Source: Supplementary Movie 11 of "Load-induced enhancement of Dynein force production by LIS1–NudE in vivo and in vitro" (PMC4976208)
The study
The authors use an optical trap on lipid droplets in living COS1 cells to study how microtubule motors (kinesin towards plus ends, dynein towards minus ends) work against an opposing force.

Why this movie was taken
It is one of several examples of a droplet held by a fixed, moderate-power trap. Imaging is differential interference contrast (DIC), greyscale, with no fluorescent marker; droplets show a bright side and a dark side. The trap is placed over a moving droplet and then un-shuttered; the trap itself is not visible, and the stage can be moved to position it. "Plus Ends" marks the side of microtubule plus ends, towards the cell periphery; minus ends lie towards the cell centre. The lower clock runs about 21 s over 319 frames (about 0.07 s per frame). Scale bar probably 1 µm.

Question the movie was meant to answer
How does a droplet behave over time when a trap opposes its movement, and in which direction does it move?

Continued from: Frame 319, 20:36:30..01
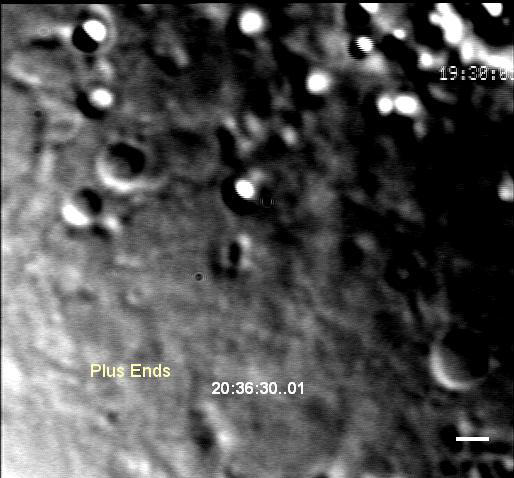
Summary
In this cell, most likely a living COS1 cell, lipid droplets act as cargo for opposing microtubule motors. Other work shows that kinesin pulls toward the plus ends and dynein toward the minus ends, while a trap pulls a displaced droplet back like a spring. Before trapping (08.62-10.82 s), several droplets moved, including one large droplet travelling at 0.6-0.7 µm/s if the bar is 1 µm. Stage movement (10.89-11.23 s) then brought that same droplet to the trap, about 8.5 µm away, and it stopped. From 11.2 to about 19.7 s it stayed within about 0.05 µm. It then pulled inward three times. The first pull reached about 0.13 µm, held for about a second and snapped back near 20.9 s. The second reached about 0.16 µm and snapped back near 21.9 s. The third began near 23 s, passed the same distance, was labelled "Escape" near 25.1 s, and continued at 0.3-0.5 µm/s, probably driven by dynein. The droplet slipped back about 0.15 µm near 27.5 s and 0.3 µm near 28.5 s, recovered each time, and ended about 1.5 µm from where it was held. Untrapped droplets paused, ran and reversed throughout, so transport in the cell never stopped.

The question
The movie largely answers it. Opposed by the trap, the droplet first held still for about 8.5 s, then made two failed pulls with fast returns (20.40 to 22.34), and escaped on the third (23 to 25.46). All three pulls point away from the plus-end side, while the nearest vacuole-like bodies moved much less, so net escape toward the minus ends is fairly clear. The escape path lies about 120° from the path before trapping, which skirted the crowded interior, so the microtubule or motor set may have changed. The mechanism is not settled. Dynein is inferred from direction, the long hold could be a stall or detached motors, and neither force nor the moment of trap release can be read from the frames. This is also only one droplet.

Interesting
First, the droplet escaped only after two snap-backs. Other work on COS1 droplets found that dynein-driven force and holding time rise over successive attempts, and that this needs NudEL (PMC6335402). Here the reach grew slightly from the first pull to the second, but the second was shorter, so this movie alone does not show adaptation. In a companion movie of a NudE/NudEL-knockdown cell, a trapped droplet made excursions of only about 0.1 µm, with snap-backs, and never left in over a minute. Confidence in the attempts is high, in adaptation low. A fast position detector and many droplets, with and without NudEL, would test it.

Second, the droplet was slow (0.3-0.5 µm/s on average) while leaving, even near its own radius from the trap, while a free droplet nearby reached about 1 µm/s, and it later slipped back twice. Few engaged motors, local drag or residual trap force could explain this. The slow pace is fairly certain, its cause is not. Shuttering the trap at escape and partially inhibiting dynein would help separate these.

Third, a curved, ring-like organelle touched the held droplet, moved with it during the failed pulls, then was left behind. It may be a mitochondrion or endoplasmic reticulum in contact, perhaps adding resistance. The coupling is visible, the role a guess. Labelling both organelles and comparing escape times with and without contact would test this.

